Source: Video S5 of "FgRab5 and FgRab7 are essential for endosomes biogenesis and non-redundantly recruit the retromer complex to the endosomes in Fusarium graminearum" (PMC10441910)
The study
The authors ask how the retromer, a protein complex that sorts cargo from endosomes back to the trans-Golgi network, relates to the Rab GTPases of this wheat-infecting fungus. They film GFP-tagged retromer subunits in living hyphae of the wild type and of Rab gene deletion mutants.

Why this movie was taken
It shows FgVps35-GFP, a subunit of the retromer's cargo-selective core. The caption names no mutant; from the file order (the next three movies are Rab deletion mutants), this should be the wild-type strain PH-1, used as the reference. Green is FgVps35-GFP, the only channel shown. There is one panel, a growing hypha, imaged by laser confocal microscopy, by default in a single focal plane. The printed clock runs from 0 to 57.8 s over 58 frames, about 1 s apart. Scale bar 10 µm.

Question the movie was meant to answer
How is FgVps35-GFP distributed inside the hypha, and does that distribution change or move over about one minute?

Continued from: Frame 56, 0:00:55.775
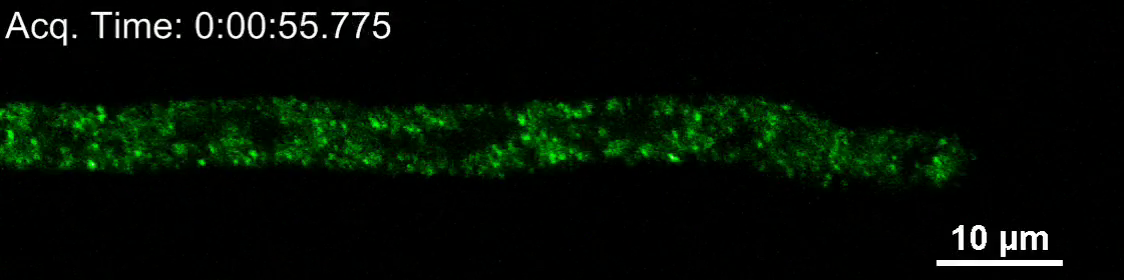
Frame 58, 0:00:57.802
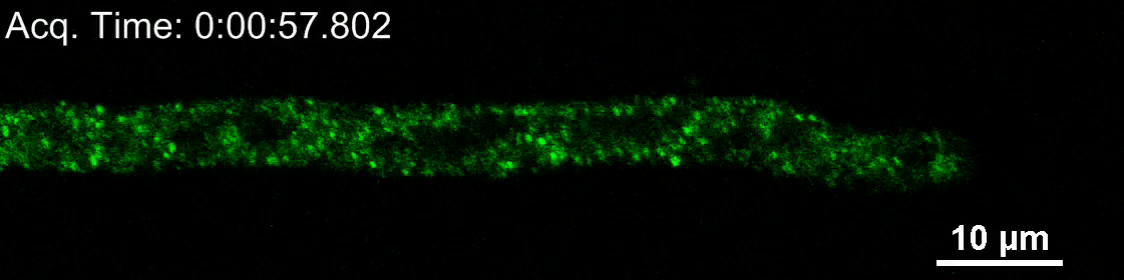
The retromer ends the minute much as it began, on many scattered bodies plus a cytoplasmic haze, with local turnover inside a nearly steady overall distribution. Far back, FgVps35-GFP bodies on opposite edges each stay within about 0.4 µm, extending these parked sites to roughly six seconds. The bright edge body behind the taper does the same, dimming at 56 s and recovering, and the midway cluster resolves into adjacent spots in place.

The bridge between the two dark areas shrinks at 56 s, leaving one broad dark zone, then returns at 57 s. The compartments probably stay separate while endosome-bearing cytoplasm shifts between them or the focus changes slightly. The near-tip gathering blurs into a patch without moving now, but it lies about 1 µm closer to the apex than it did at 10 to 20 s. The apex has not advanced, so this part of the pattern shifted within the tip.

Overall, tethering or paused transport explains the lingering bodies; short motor runs are plausible for others, but one-second sampling proves none. Without markers, calling these bodies endosomes also remains an inference.

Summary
Retromer sorts cargo on endosomes and, in yeast and animal cells, returns it to the trans-Golgi network. In this hypha, FgVps35-GFP occupies many small bodies, probably endosomes, within a dimmer cytoplasmic haze. From 0 s the bodies are scattered along the hypha and excluded from larger compartments, probably vacuoles or nuclei.

The bodies change neighbours within one to two seconds, but not uniformly. After one second, only 57% of bright bodies have a body within 0.4 µm of their place, against about 20% by chance. Yet about 25 positions can be followed for ten seconds or more, against about one by chance. The longest was a body beside a large midway compartment, parked from about 13 to 43 s. A site behind the taper stayed occupied from about 6 to 20 s, then was mostly haze by 26 s. Clusters formed and loosened: about four bodies lined one edge at 20 s, clumped at 21 to 22 s and dispersed by 23 s. Tethering or paused transport could explain the lingering bodies. Possible short runs at 19 to 20 s and 38 to 40 s approach motor speeds, but their identity is uncertain.

A loose near-tip gathering lay beside a compartment from about 10 s onward. It moved about 1 µm tipward, from the compartment's flank to its tipward face, between about 22 and 32 s, and stayed there. At 57.8 s the overall distribution otherwise resembles the start, and the tip has not measurably advanced.

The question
The movie answers the question partly. It answers distribution clearly: FgVps35-GFP lies on scattered bodies and in a haze, both near the edge and inside, and reaches the tip without a lasting apical cap. The frames at 0, 15, 26, 44 and 58 s all show this. Over the minute, local positions change continually while the overall pattern persists. Movement is answered less well. Sites are lost and replaced between consecutive seconds, and some bodies drift slowly, but sampling at 1 s, probably in one focal plane, cannot separate fast runs from replacement or focus changes. Bodies show no clear excess of steps near 2 µm per second, so uniform, sustained runs at that speed are probably not common among the bright ones. One hypha, whose wild-type identity is inferred, cannot by itself show the effect of any Rab. In the companion ΔFgrab7 movie the protein is mostly haze with few, weaker bodies, as expected if Rab7 helps hold retromer on membranes, but that is also one hypha.

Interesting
1. Retromer bodies repeatedly occupy the borders of excluding compartments, notably midway at 13 to 43 s and far back at 48 to 51 s. Endosomes may be contacting vacuoles, or merely confined in the thin cytoplasm beside them. In the rice blast fungus, Vps35-GFP bodies lie at or near vacuole membranes and move along with late endosomes (PMC4686016), which makes contact plausible. I am confident of the recurrence, but not of contact. Vacuole and nuclear markers, compared with randomised positions, would test it.

2. Neighbouring bodies differ in how long they stay: some sites held for ten to thirty seconds while others turned over each second. This could reflect tethered and motor-bound endosomes; in rice blast, Vps35 body movement needs microtubules, not actin (PMC4686016). I am fairly sure of the difference, but not of its cause. Faster three-dimensional imaging with endosome markers and microtubule depolymerisation could separate these.

3. The apex did not measurably advance in 58 s (net change under about 0.3 µm), although this should be a growing hypha. The same measurement finds about 1.6 µm of advance in the companion ΔFgrab5A movie, and Aspergillus tips can extend about 1 µm per minute (PMC5880334). Growth may be slow, paused or impaired by imaging, so retromer behaviour may not represent fast growth. I am fairly sure advance was small, but not why. Longer, low-light movies with an FM4-64-stained Spitzenkörper would relate retromer behaviour to growth rate.

